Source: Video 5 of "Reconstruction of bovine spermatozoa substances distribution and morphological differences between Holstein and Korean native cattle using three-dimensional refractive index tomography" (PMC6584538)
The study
The authors use a commercial label-free holographic microscope (HT-1H, optical diffraction tomography) to image single bovine, porcine and mouse sperm, measure their shape and refractive index in 3D, and compare Holstein with Korean native cattle.

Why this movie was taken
It is one of six videos of live sperm showing that the instrument can monitor them continuously. It films two sperm, probably bovine (thawed semen, Percoll-separated, in a drop of PBS on a glass slide); neither species nor breed is stated for this video. There is no dye or fluorescent marker. It is a single greyscale panel, apparently the live camera view rather than a reconstructed tomogram: the fine stripes are probably interference fringes, and grey level is not a specific molecule. The round bright spot with rings at upper left is not identified by the paper. The toolbar in the first frame (Chinese for "paused") belongs to screen-recording software, and the small central cross appears to be an on-screen cursor or marker. No frame interval, clock or scale bar is given; many frames are repeats.

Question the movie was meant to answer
How do these two sperm move, and how are they positioned relative to each other over time?

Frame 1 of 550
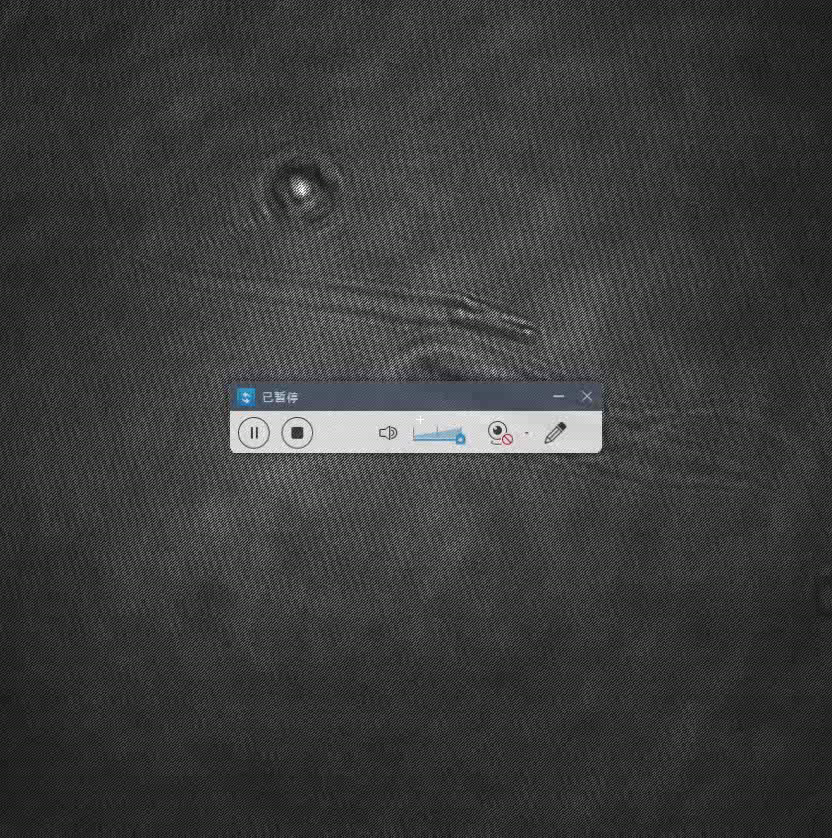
Two sperm lie with their heads close together, their tails running off in roughly opposite directions. Each cell is a compact, DNA-packed head driven by a flagellum. In mammalian sperm generally, mitochondria wrap the midpiece just behind the head, and dynein motors along the axoneme use ATP to slide microtubule doublets, bending the tail in waves that push the cell head-first. Without dye, contrast comes from refractive index, so the dense head should delay light most and the thin tail only faintly. The movie asks how these cells move and whether they stay this close.

The upper sperm shows a narrow, sharply outlined head, probably a flattened paddle seen nearly edge-on, and a long, almost straight tail with only a slight angle near the head. The second cell's head seems to be the blurred, broader curve just beneath it, partly hidden by the toolbar. Its tail appears to extend the other way as faint, spreading lines, which could be a beating flagellum or defocus at a different depth. One frame cannot show whether either cell is swimming, stuck to the glass or dead, and proximity does not establish contact. The ringed bright spot nearby remains unidentified.

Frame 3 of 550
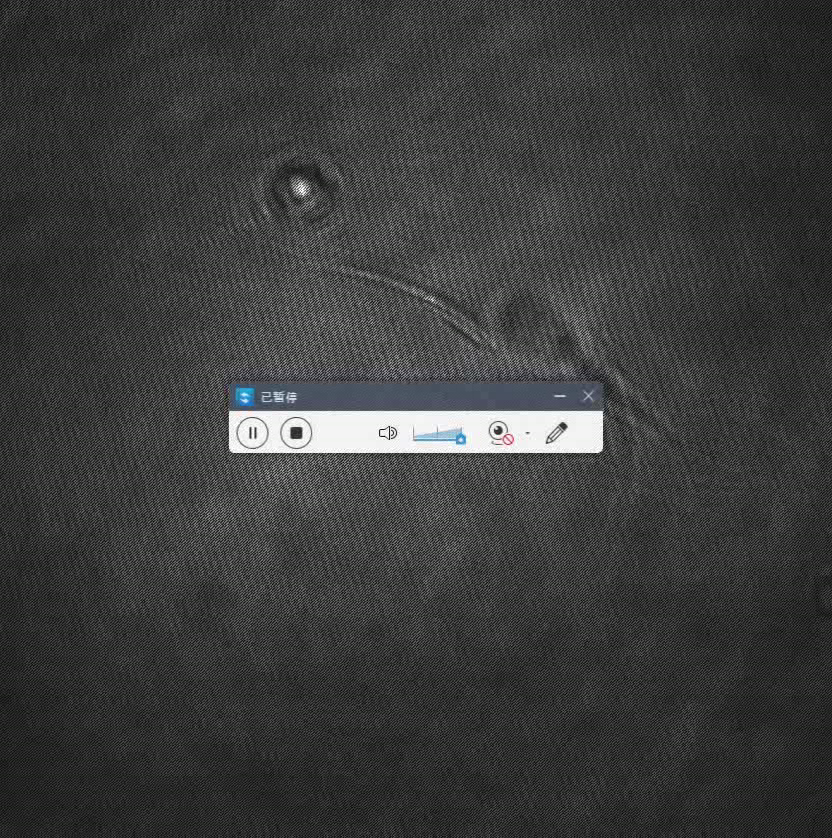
Both sperm are alive and motile: they reorient and change shape while the ringed spot beside them stays put, so stage drift or bulk flow is unlikely. The upper cell first swings its narrow head steeply toward the second cell. Its tail, nearly straight before, then bows into a smooth arc, as expected when dynein-driven sliding in the axoneme is turned into a bend. The frames are too far apart in phase to follow the wave or estimate beat frequency.

The second cell brings its broad head alongside the first. A blurred, rounder head then appears on the other side, with its tail still trailing away from its neighbour. If this is the same head, it probably crossed at another depth and turned or tilted, though the toolbar hides part of the path. The cells stay together without clear forward progress, which could reflect mutual obstruction, sticking or tethering to the glass. Overlapping images do not establish adhesion.

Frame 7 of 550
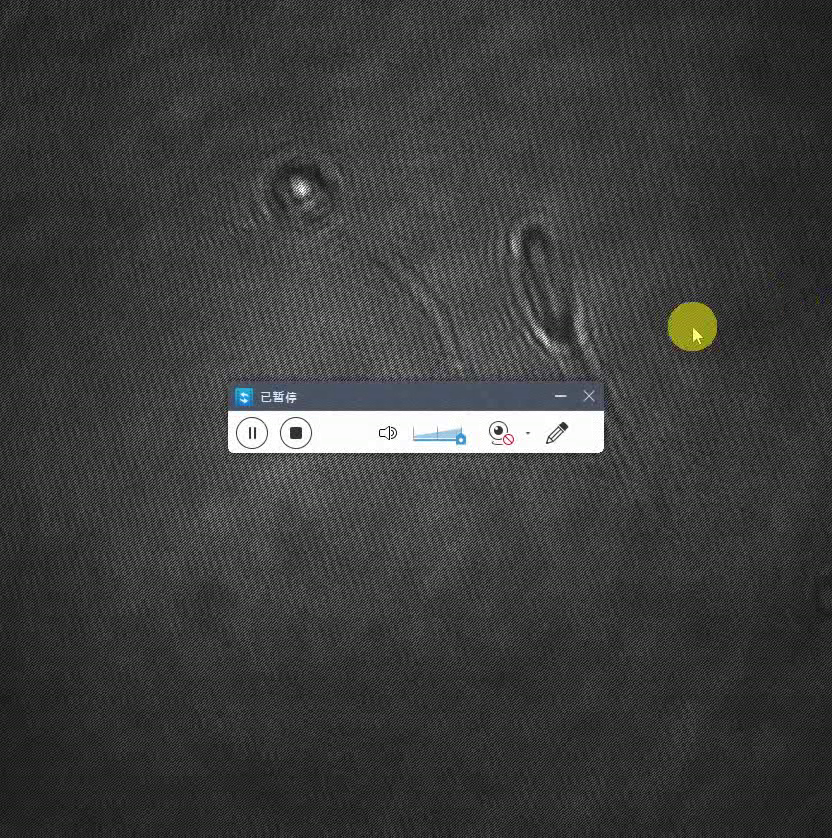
The second sperm keeps swimming and appears to roll about its long axis. Its broad, blurred head first narrows, then sharpens into a slim outline pointing away from its trailing tail, as a flattened paddle would if it turned partly edge-on. In mammalian sperm, an out-of-plane component of the flagellar beat commonly drives this rolling. A change in depth probably contributes to the sharpening, so the narrowing is not all rotation. The head's tip also reaches further forward, a modest head-first advance that qualifies my earlier remark about no clear progress.

The first cell's visible tail swings to a steeper angle while keeping a bend in the same direction, so its flagellum or whole body has pivoted; its head is probably behind the toolbar. Clear space now separates this visible tail from the second head, which argues against those parts being stuck together. Contact elsewhere stays hidden. The changes come in only two distinct steps between repeated frames, so beat and roll rates cannot be read.

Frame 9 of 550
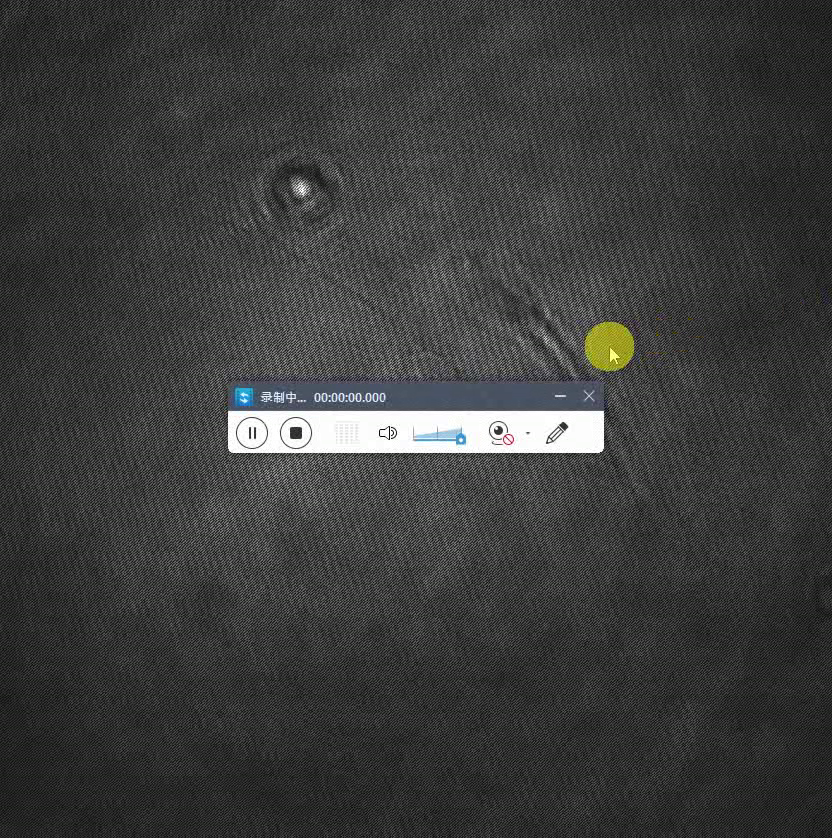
The second sperm is swinging its head from side to side on a strongly bending flagellum, the yaw that a beating tail imposes on a free head. The head first tips by roughly 50 degrees toward the first cell's side, leaving a sharp bend just behind it, then swings about halfway back and nearly realigns with the tail. The far tail stays in much the same area, so the front pivots while the cell as a whole hardly travels. A tail stuck to the glass would do this, but so would snapshots of an ordinary beat. The forward reach I called a modest advance now looks more like part of this swing.

The head also blurs, then thins to a faint streak, consistent with further rolling toward edge-on plus a change in depth. The first cell's tail almost fades out, then returns as a finer, straighter line reaching toward the ringed spot, so its flagellum has probably moved too. The two cells remain neighbours, without demonstrable contact.

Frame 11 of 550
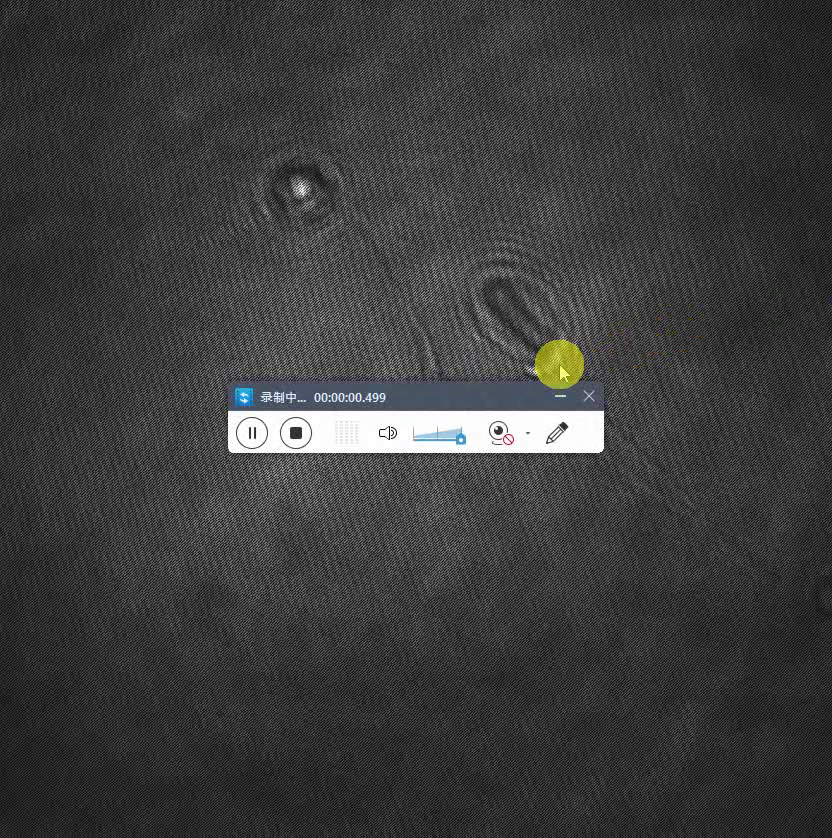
The second sperm has rolled again, now probably turning more of its flat face toward us: the faint streak becomes a clear, elongated head. The wide rings around it suggest a change in depth too, so the apparent broadening is not a pure measure of rotation. Its head stays in nearly the same place, while the visible far tail sweeps outward and falls almost into line with the head. This weakens my earlier suggestion that the tail is stuck to the glass, at least along that stretch, and better fits a beating flagellum whose side-to-side forces turn the cell without net advance here.

The first sperm's tail also sweeps closer to its neighbour and curves more steeply toward the hidden head, as expected if the axoneme is still bending. Clear space remains between this tail and the second head. The recorder's timer jumps half a second while the cells' image repeats, so it cannot time either beat.

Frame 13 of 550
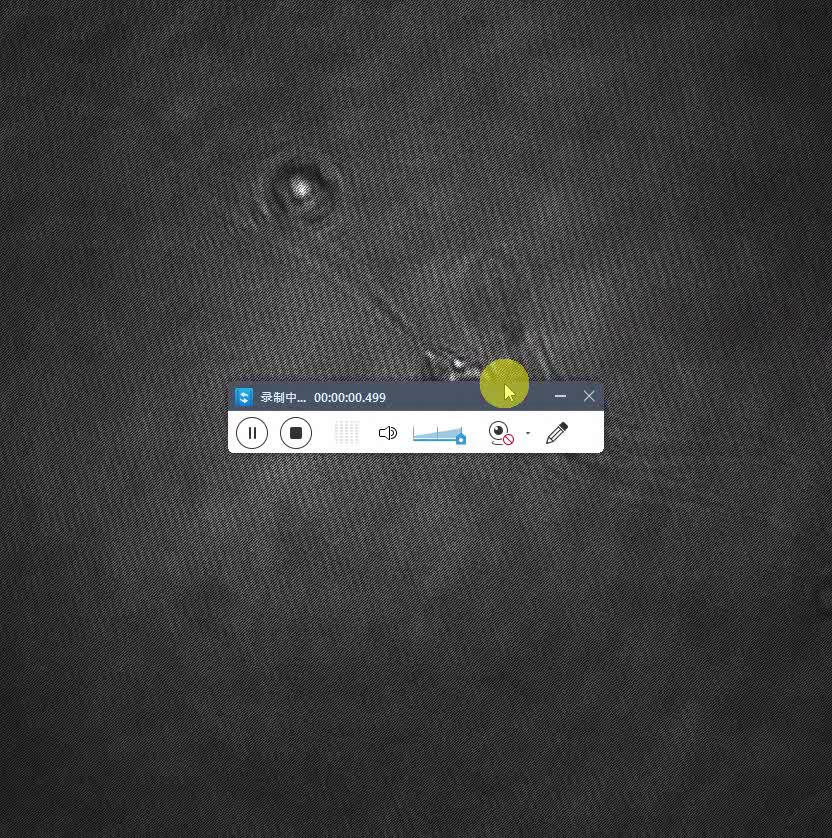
The second sperm throws its flagellum into a strong bend and turns its head with it. The head, aligned with its tail a moment ago, pivots roughly 30 degrees away from the first cell, while the far tail swings toward the same side, so the cell forms an open bow. Opposing swings at the two ends are what a free, force-balanced swimmer should show, and the head again gains little ground. It also fades into a broad smear, so it has probably left the focal plane, perhaps with more roll.

The first sperm's tail straightens and now points toward the ringed spot, with a compact, strongly refracting structure at its inner end. This is probably the base of its head emerging from behind the toolbar, though overlapping parts of both cells could look similar. That structure lies close to the base of the second head, so the clear space I noted along the tail does not extend to the heads; contact there is possible but unproven.

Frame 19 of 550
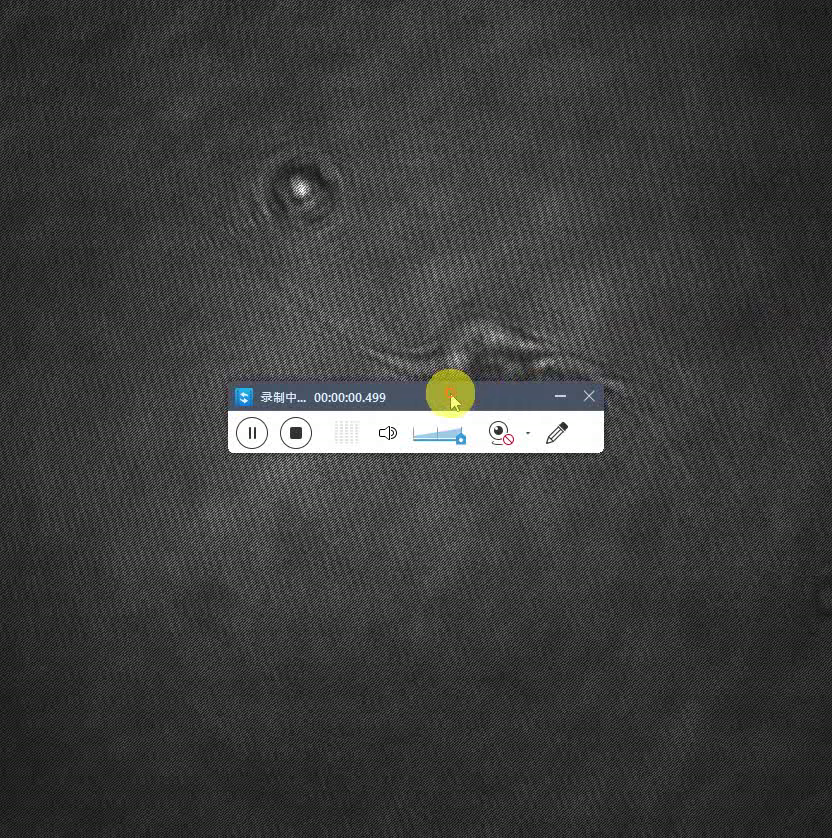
The second sperm makes its largest turn so far, and its flagellum clearly drives it: the axoneme throws the front of the tail into a wide arc as the head swings from pointing steeply away to lying almost beside the first cell's head. Just before this, the blurred head sharpens to a slim outline, probably rolling edge-on and returning toward focus. The tail then leaves the arc and drops back, while the head looks broad and fringed again, suggesting another roll or depth change. Because the neck and front of the tail shift sideways too, a simple pivot of the head no longer describes the motion.

The first sperm's tail also changes from nearly straight to curved near its head, so it is probably still bending actively, though a push from its neighbour is possible. The two fronts end as one arched, overlapping outline. They could be touching or crossing at different depths; their tails still run in opposite directions, and neither cell swims away.

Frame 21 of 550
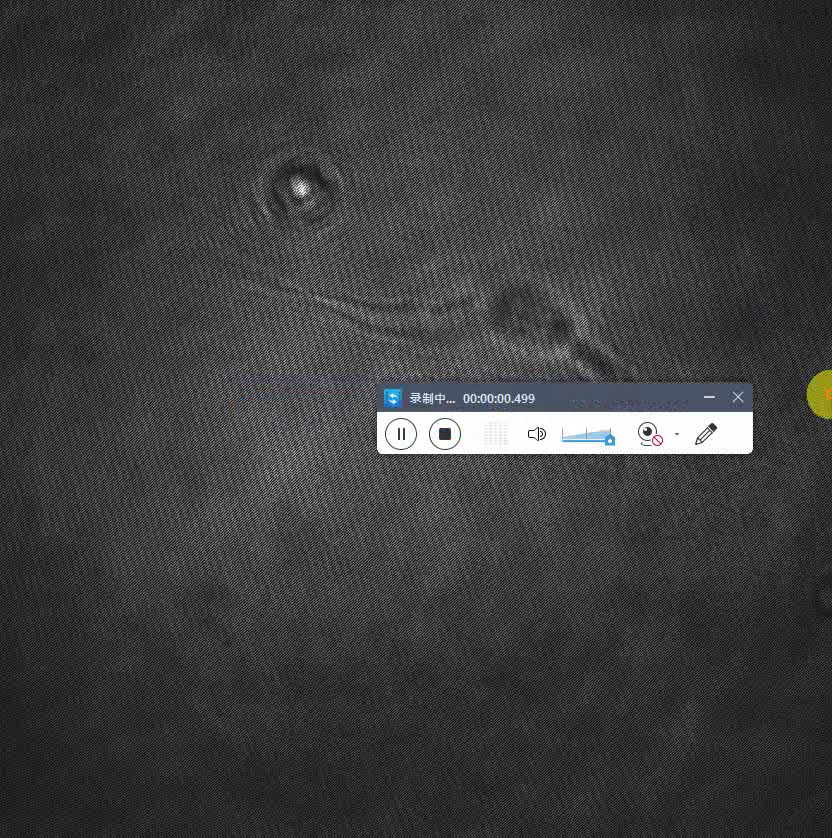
The two sperm shift together, so their heads may be mechanically linked. The arched overlap first resolves into one crisp, elongated head, with the first cell's tail ending against its tip and the second cell's tail faintly visible on the far side. Then the head and the inner end of the first tail move by a similar amount in the same direction, while the ringed spot stays put. Sticking, entanglement or one cell pushing the other would explain this, but two independent swimmers could match by chance over one step.

The head becomes a dim, rounded patch, probably from further rolling, tilt or a change in depth. A narrow, dense neck trails from it toward the second cell's tail, so I still assign this head to the second cell, though an overlapping first head is possible. The first flagellum now bows smoothly up to it, its doubled outline probably reflecting defocus. Both axonemes probably still drive bending, with little sign of separation.

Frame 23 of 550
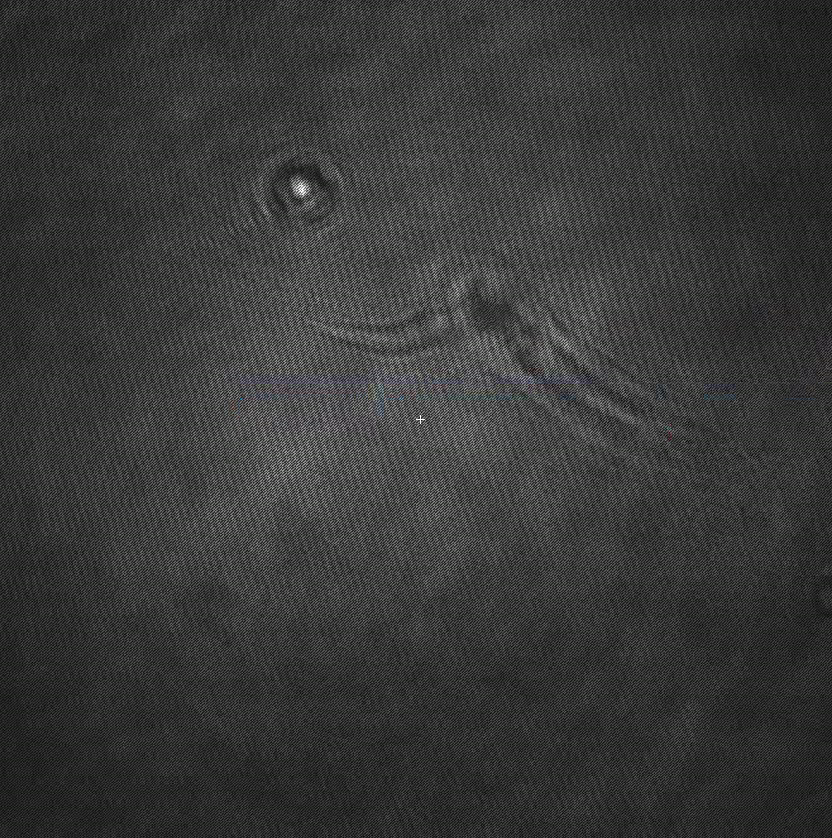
Both sperm now converge on one dense patch, so their heads probably overlap and may be joined. The area that had been hidden is now exposed and contains no other head. My earlier guess that the first head lay there does not hold for this moment, and it is more likely superimposed on the second or too blurred to separate.

The broad patch becomes smaller and more compact as it shifts toward the first cell's tail, as a paddle-shaped head might look when rolling or tilting. The first flagellum stays bowed and less of its outer part is visible, probably because it has left focus.

The second tail first splits into two branches that spread apart behind one neck, then trails as several near-parallel lines. Defocus can double a tail but would not make the copies diverge, so one flagellum probably swept through an arc during a single exposure; a second flagellum is not excluded.

The recorder's clock gains half a second over the twelve frames ending here, so the recording runs at about 24 frames per second. Free bovine sperm in another study beat at about 24 Hz (PMC8113191), too fast for the fresh pictures here to follow wave by wave. Tails pushing in roughly opposite directions would partly cancel, which could explain why the pair jostles without departing.

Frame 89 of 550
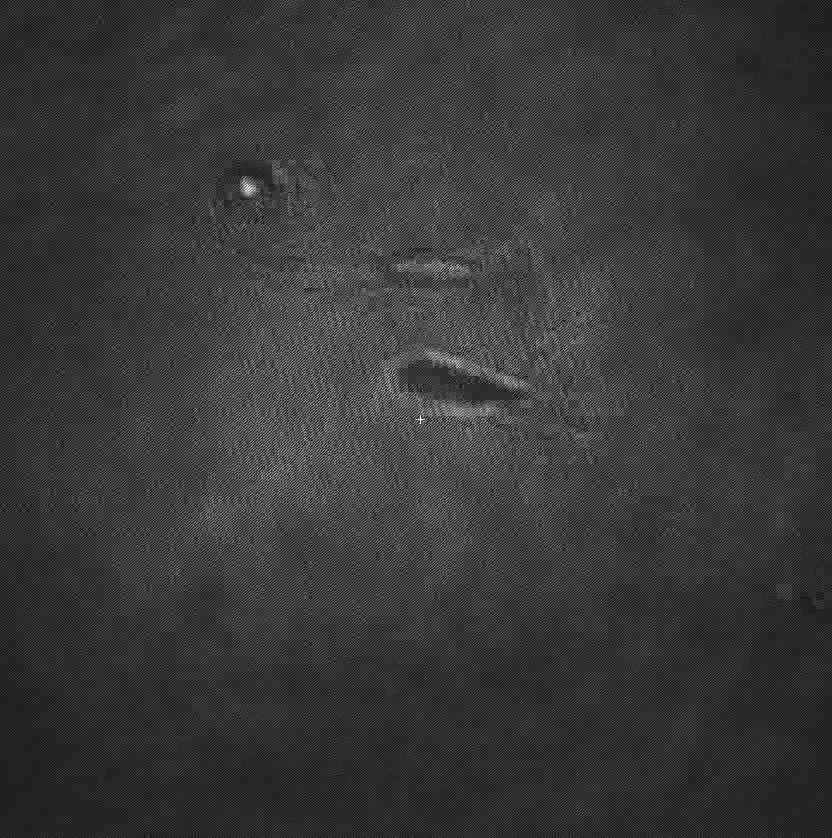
The second sperm beats hard beside a neighbour whose pose changes more gradually, and their heads part almost at once. The dense patch was therefore two overlapping cells, and a rigid head-to-head bond is unlikely. The second head snaps into a crisp, slim outline, then flips to one side of the first head and the other, crosses it and parts again several times. Its tail often shows as branches spreading from one neck, but as a single line at other moments, as one flagellum sweeping quickly through each exposure would appear.

The first head is first held raised on a bowed tail. It then comes down and hangs at a sharp neck angle as a pale, rounded oval for many pictures, and finally returns into line with a straighter tail. The cell may be bending its own neck, or its neighbour may be pushing it; the change from slim to oval probably includes rolling.

The interval ends with the heads side by side, facing opposite ways, with one to two head widths between them. A flexible tether remains possible and could explain why they keep returning.

The ringed spot, steady until now, shifts along one axis by about half a head length within a few frames and stops. Stage movement explains this better than flow, and it cannot explain the separation.

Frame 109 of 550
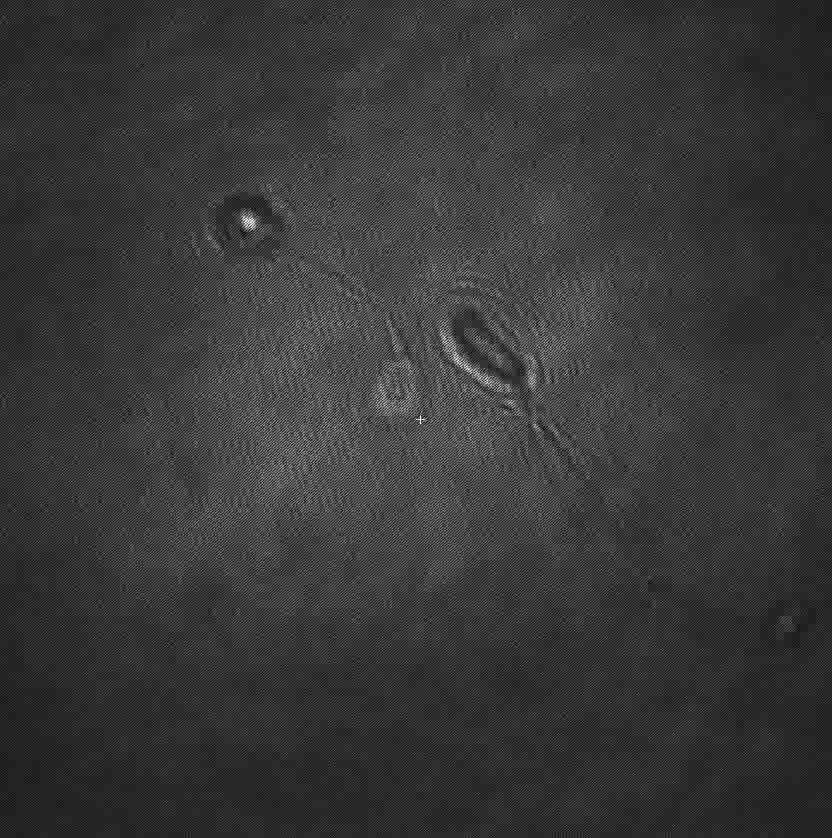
The two sperm pull apart again after another spell of overlap, which makes lasting head-to-head adhesion less likely. Their fronts first swing into one long arch and merge into blurred or dense outlines, then two separate heads emerge, each on its own tail. With the tails running apart and not visibly crossing, entanglement farther back also loses support, though a fine tether would be invisible here.

The first head again hangs at a sharp angle from a tail that leads toward the ringed spot, so its flagellum is strongly bent near the neck for a second time. This tail has reached the spot's edge repeatedly, so it may be caught there, but it has also swung away. The second sperm shows a broad oval head, probably its flat face, having rolled from the earlier wedge, while its flagellum trails nearly straight.

The spot steps again, now at right angles to its previous shift, and stops. Abrupt moves along one axis at a time fit repositioning of the stage better than flow, and cannot explain these turns. Neither cell has swum away.

